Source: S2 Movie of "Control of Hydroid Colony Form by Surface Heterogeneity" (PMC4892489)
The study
The authors grow colonies of the hydroid Podocoryna carnea (single strain P3) on silicon wafers etched with various groove patterns, and examine how the surface relates to colony growth. Colonies consist of polyps joined by a network of stolons, tubes that elongate at their tips, branch laterally, fuse with one another and are enclosed in a secreted chitinous perisarc. New polyps form on existing stolons.

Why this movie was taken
It is the representative time series for the finest grid in a pilot series with different groove spacings. Grooves are 50 µm wide and 50 µm deep, crossing at 90° every 150 µm, with unetched plateaus between them. A living colony, started from a small explant tied on with thread and fed every other day, is seen from above in greyscale; no stain or fluorescent marker is stated. Single panel. Colonies were imaged about weekly; the printed labels run from day 7 to day 90. There is no scale bar: the grid gives the scale. The paper does not identify the large white areas at the left edge.

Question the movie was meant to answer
Where on the patterned surface do stolons grow as the colony develops, and does this change with time?

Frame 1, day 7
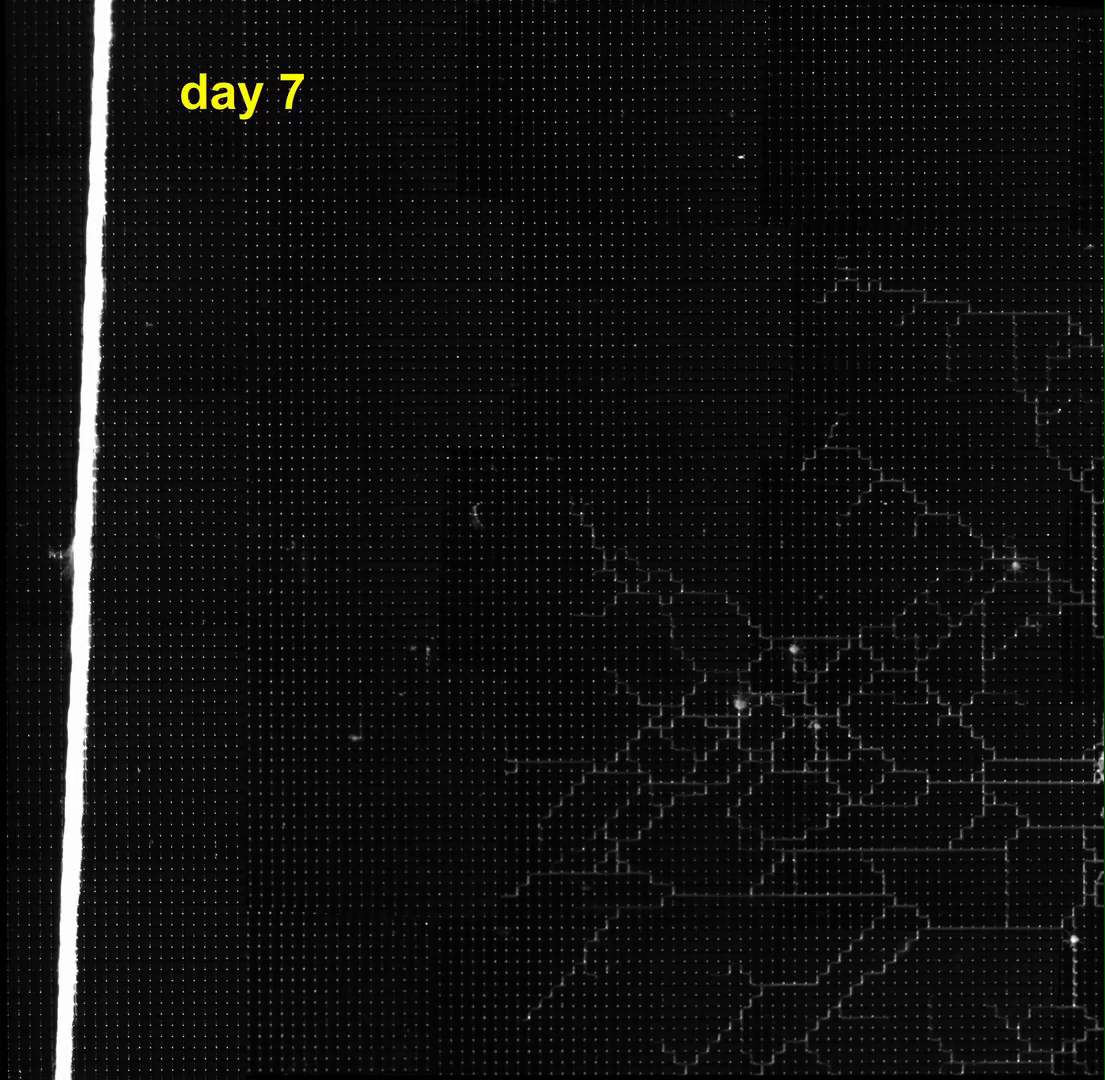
A *Podocoryna* colony is one continuous animal: feeding polyps share a gastrovascular cavity through stolons, two-layered epithelial tubes sheathed in chitinous perisarc. In hydroids generally, polyp contractions drive food-laden fluid through the stolons, supplying growth. Tips advance over the substrate while the perisarc hardens behind them, so the network largely records the paths tips took. Here the grooves test whether surface relief steers those tips, and whether that control lasts as the colony matures.

By day 7 the colony is in an exploratory phase, spreading as a sparse network from the side opposite the large white band, probably from an explant at or beyond the field's edge. Its stolons already follow the lattice: they run straight along grid lines or turn at right angles, and they travel diagonally only as staircases, as though tips choose a new groove at crossings. The tips are therefore probably confined by groove walls, though this view cannot show stolon depth directly. Many branches meet to form closed loops, consistent with fusion, which would give the fluid alternative routes, while free ends extend into bare surface. A few bright bodies on the stolons are probably young polyps. The intervening plateaus appear almost entirely uncolonised.

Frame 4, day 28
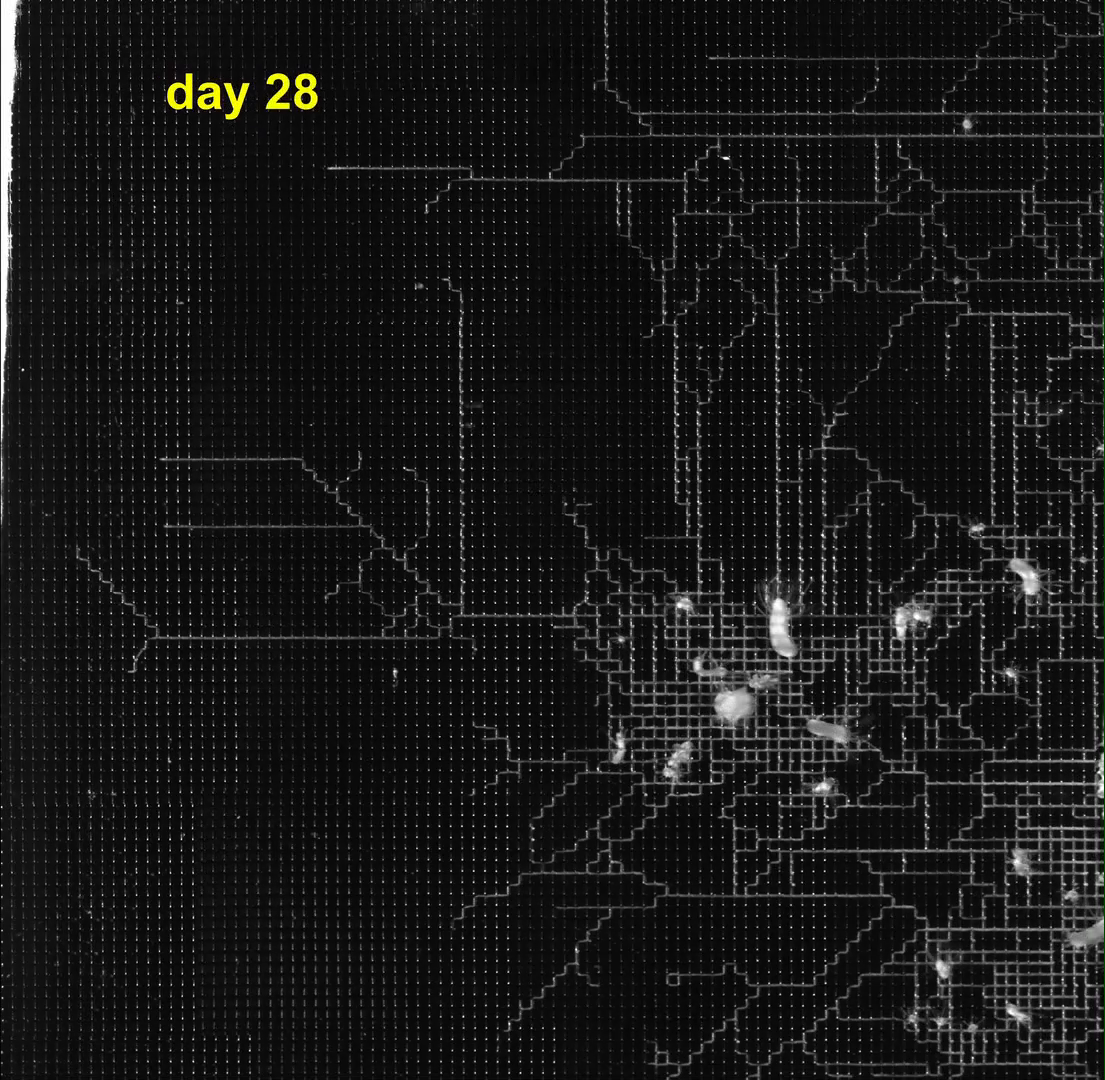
The colony has moved from exploring to consolidating, and then to a burst of extension. Between days 7 and 21 most outer tips gained only a few grid units while lateral branches packed the grooves around the feeding centres; total stolon length then roughly doubled between days 21 and 28, when runners shot far into bare grid, the longest about 6 mm. Several bright bodies from day 7 grew in place into large, tentacled polyps, so they were young polyps. Around these and a second cluster nearer the presumed origin, branches now make a square mesh.

Parts of the equally old network away from polyps remain open, so age alone does not explain the infilling. Probably polyp-driven flow delivers food and mechanical stimulation that promote local branching. Tips also advanced unevenly, some lower ones barely moving. In this strain, tracer from one fed polyp reaches some tips and not their neighbours (PMC4567339), so uneven supply is plausible.

Groove guidance still holds, even where crowded: stolons run straight or staircase, and plateaus inside the mesh look mostly bare. One short slanted piece behind a far tip is a rare exception. Day-7 paths largely persist, so new growth adds to the old framework.

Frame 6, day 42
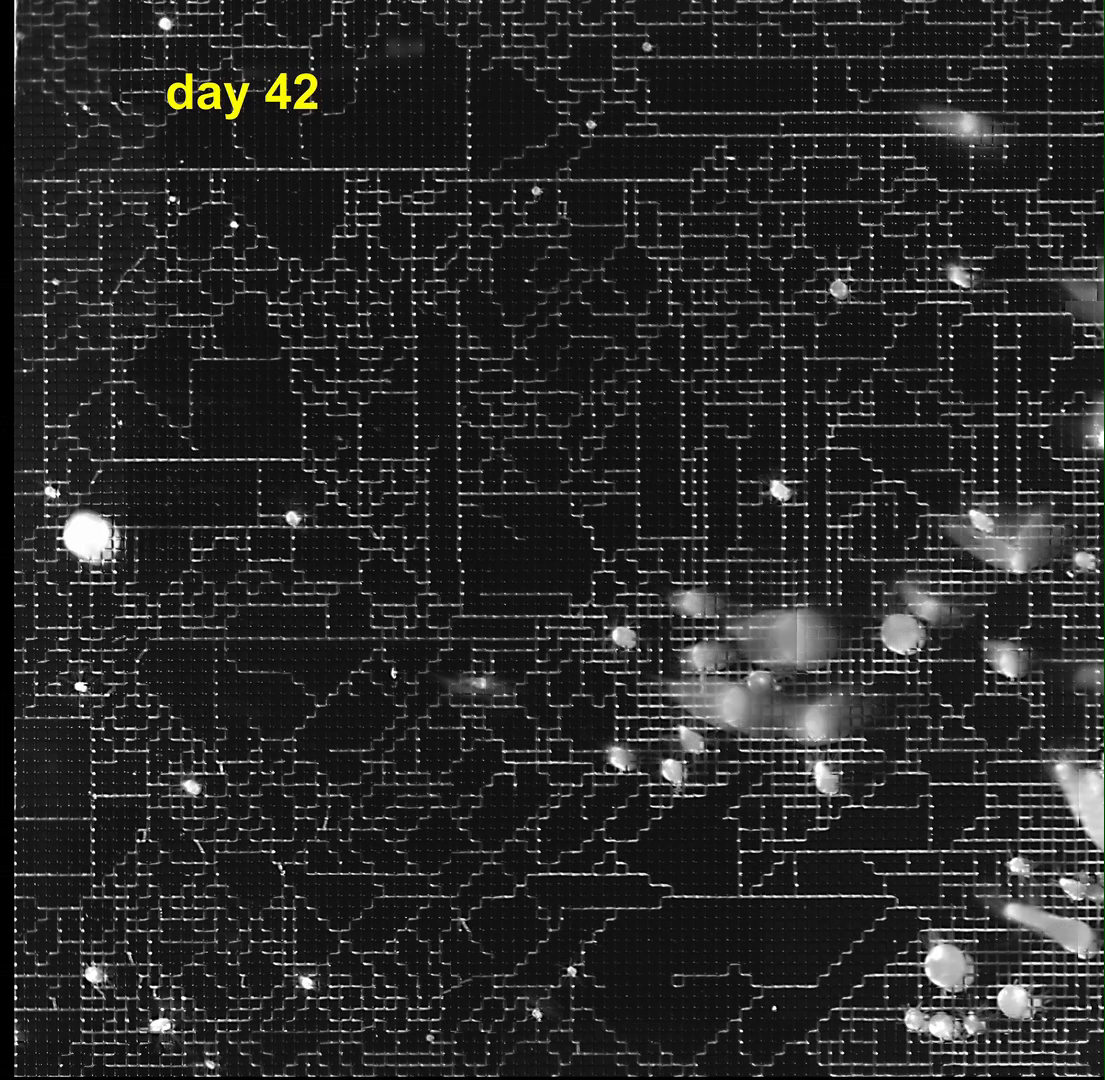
The colony has turned its advancing front into a network in two steps. By day 35 sparse runners had reached its far edge, leaving large bare blocks; by day 42 branching loops had filled much of that ground, with occupied groove segments in the outlying half rising from roughly a fifth to two-fifths. Several day-28 runners persist as straight backbones with new stolons around them. Pioneers therefore extend first and lateral branching follows, with fusion inferred from the loops, although some stolons may have entered from outside the field.

Polyps already form on this new ground: one small body near the far edge at day 35 is a large polyp a week later, and many small bodies nearby are probably younger ones. Mesh is still tightest around the older polyps, yet branching is extensive in places with no large polyp nearby, so a large neighbour is not required. Shared gastrovascular flow could supply these distant tips. Supply is not the only limit, though: pockets near the lower polyp cluster remain open, their inner stolons almost unchanged.

Grooves still govern nearly all paths, but a handful of short slanted segments, most already there at day 35, cut across one to three grid squares, probably brief escapes onto plateaus.

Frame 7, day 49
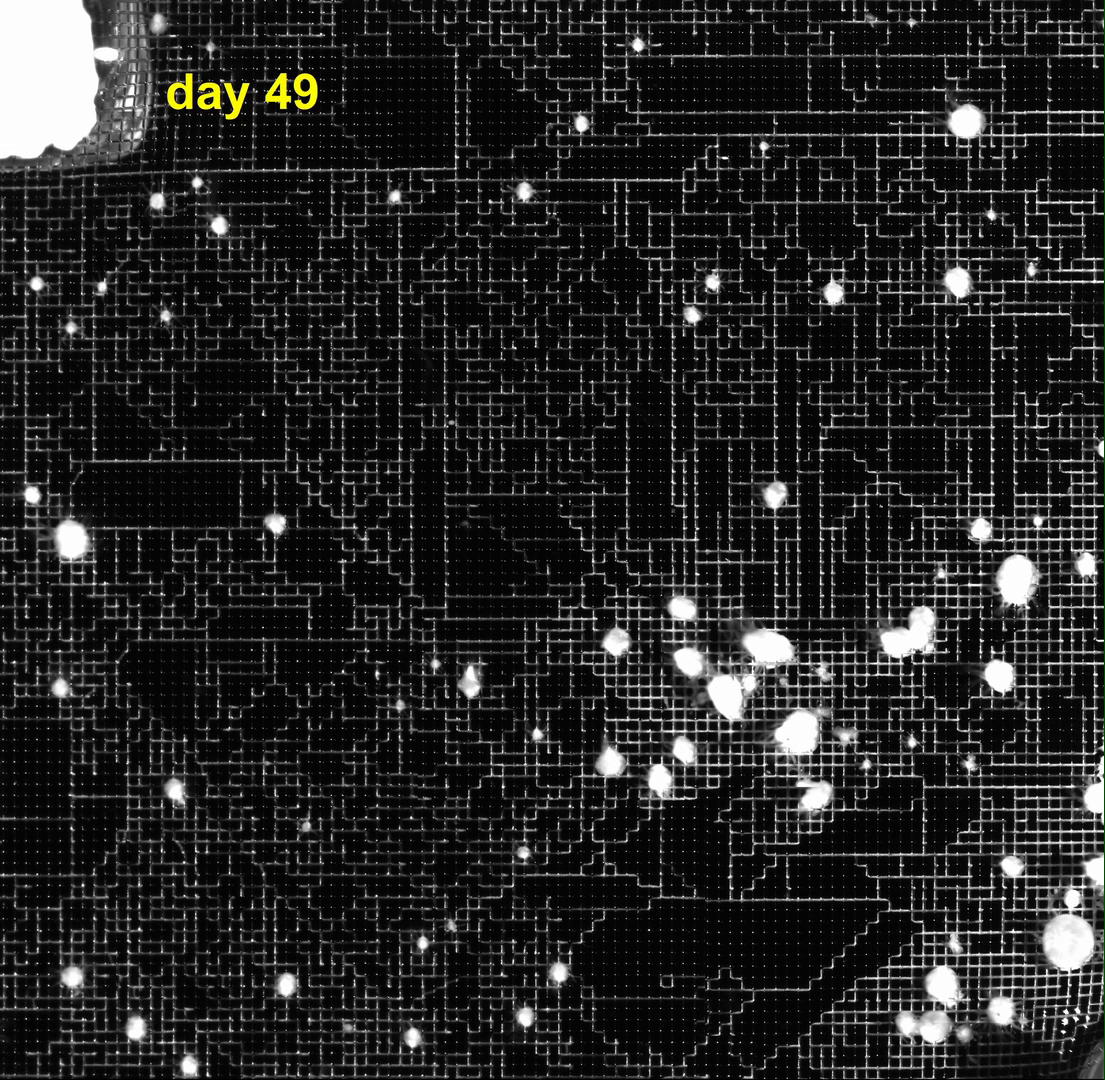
The colony is now equipping its newly colonised ground with many more polyps, turning a transport network into a feeding one. Three small bodies on the day-42 network have become larger, tentacled polyps, confirming that they were young polyps, and more have appeared on stolons far from the old clusters. Each probably adds food capture and pumping where it sits, sharing work once done by distant polyps.

Stolons meanwhile branch into remaining gaps, so about half the groove segments in the outlying half are now occupied, up from about two-fifths. Filling is selective: the strip beside a straight runner there stays largely bare, and the large pocket near the lower cluster keeps its staircase sides on the polyp side, although a new stolon has cut across its lower part. Local conditions probably set branching, perhaps differences in flow or tip supply.

Grooves still dominate. Several slanted segments persist in place, one now with a polyp at its end, so they are probably real stolons, but off-groove growth has not clearly spread. The white area hides one corner and its margin distorts the grid, so curved paths there are unreliable.

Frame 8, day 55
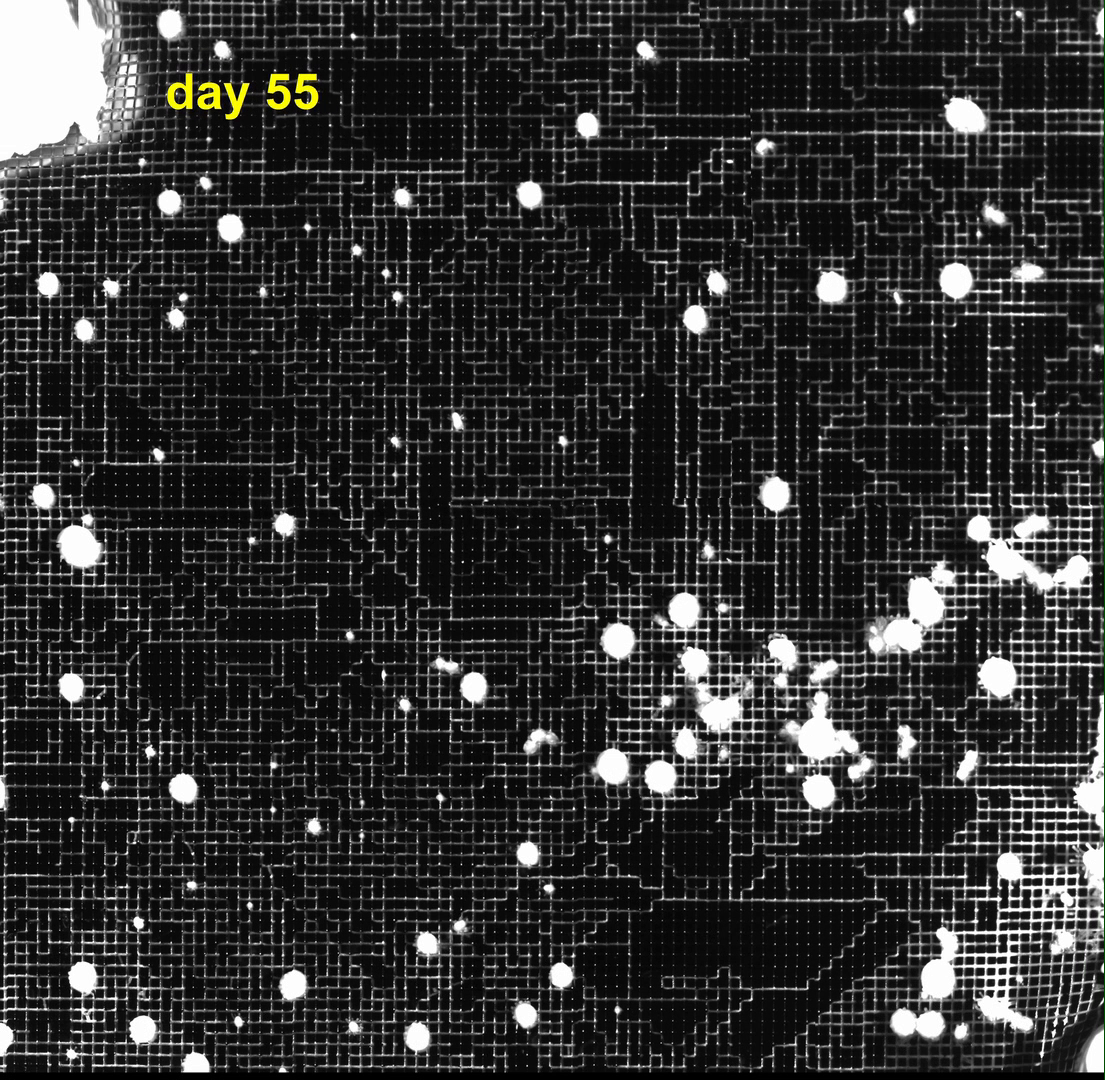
The colony is now adding polyps and closing its mesh at the same time. Across the recently colonised ground, many small day-49 bodies have become rounder and larger, and new tiny ones sit between them, so budding continues on established stolons well away from the old clusters. Part of this swelling is probably feeding state rather than growth: many polyps look plump with short, drawn-in tentacles, while two of the biggest day-49 bodies are now much smaller or reshaped. In the older cluster, faint bodies have become bright, and several are elongated or knobbly, perhaps bent, feeding polyps; medusa buds are possible but unresolved.

Stolons keep branching: in the outlying half, occupied groove segments rise from about half to about three-fifths in six days, and individual gaps open at day 49 are now crossed. The mesh has also pushed about five grid units into the large bare pocket from its outlying side. On the side nearer the lower cluster, the pocket keeps its old staircase border, so nearby polyps do not by themselves trigger infilling there. Grooves still hold almost all stolons; escape onto plateaus has not visibly spread.

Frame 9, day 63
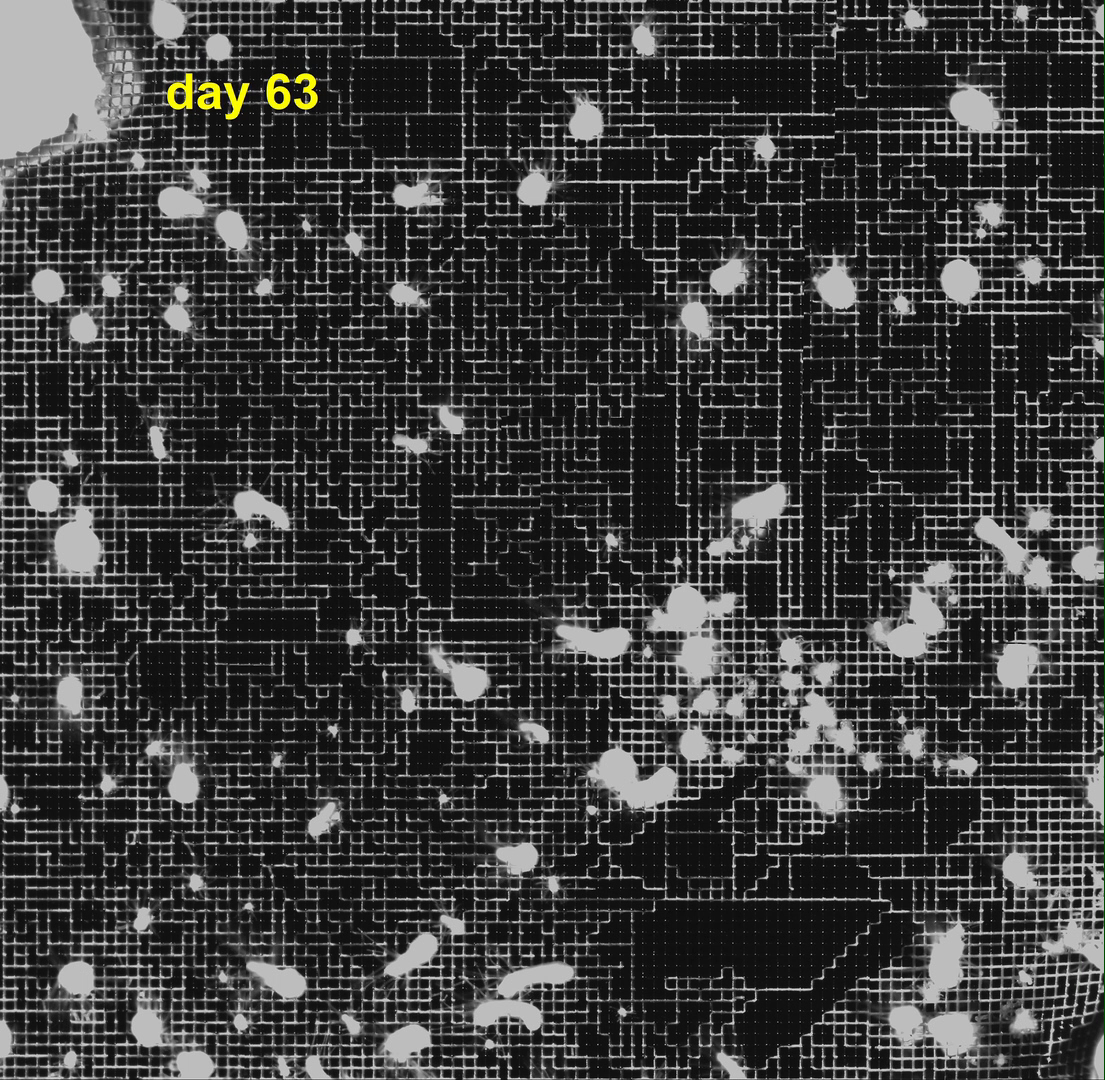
The colony is maturing its young polyps while stolon infilling slows. Many small day-55 bodies on the outlying network now stand at the same sites as larger, tentacled polyps, so feeding capacity has become more widely spread.

Posture also changes: polyps that were round and drawn in now lie elongated, some curved, with tentacles extended. Muscle contraction and relaxation, with gastrovascular filling, probably drive this. It supports feeding or contraction state, not growth alone, as part of the day-55 swelling. One knobbly day-55 body outside the older cluster is now a smooth, curved polyp, so bending or overlap explains that shape. In the cluster, large merged bodies have given way to separate smaller ones, many tentacled; whether any of these carries medusa buds cannot be told, because their surfaces are overexposed.

Stolons add some laterals within gaps in the younger mesh, which is now about two-thirds occupied, but the pocket below the older cluster keeps almost identical borders, suggesting few active tips there. Stolons remain overwhelmingly in grooves, with no clear spread onto plateaus.

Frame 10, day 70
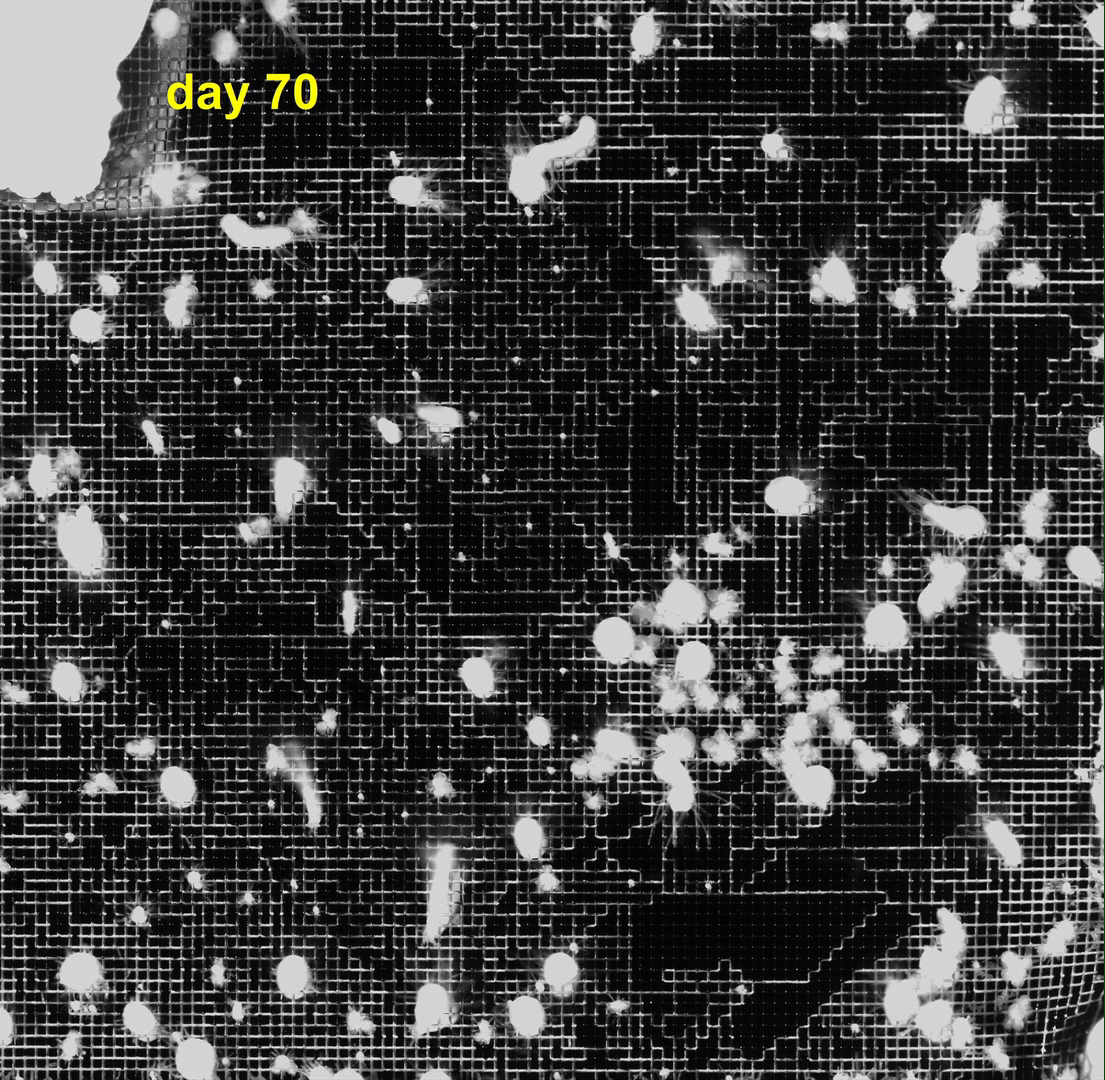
Small polyps across the colony have become lobed while the stolon network is otherwise almost static. At many outlying sites where a single small tentacled body stood at day 63, two or three rounded lobes, each very roughly a grid spacing (150 µm) wide, now sit around a tentacled centre. These are probably reproductive polyps carrying young medusa buds, since sexually mature cultures of this strain bear medusae (PMC4567339); contracted or crowded small polyps are the alternative. Large, smooth polyps, many elongated with long tentacles, remain among them as the likely feeders. In the older cluster, many small tentacled bodies look fuller and knobbly too.

Budding also continues: tiny bright bodies dot stolons across the middle of the outlying mesh, where almost none were evident a week ago. They are probably new polyps, since several earlier small bodies became tentacled, though debris cannot be excluded for each one. A few sit on sparse stolons above and inside the bare pocket. If they are buds, those stolons are living and supplied, and budding needs neither a dense mesh nor nearby stolon growth. The pocket's borders are unchanged, so its emptiness probably reflects few active tips rather than dead tissue. Stolons still keep to the grooves.

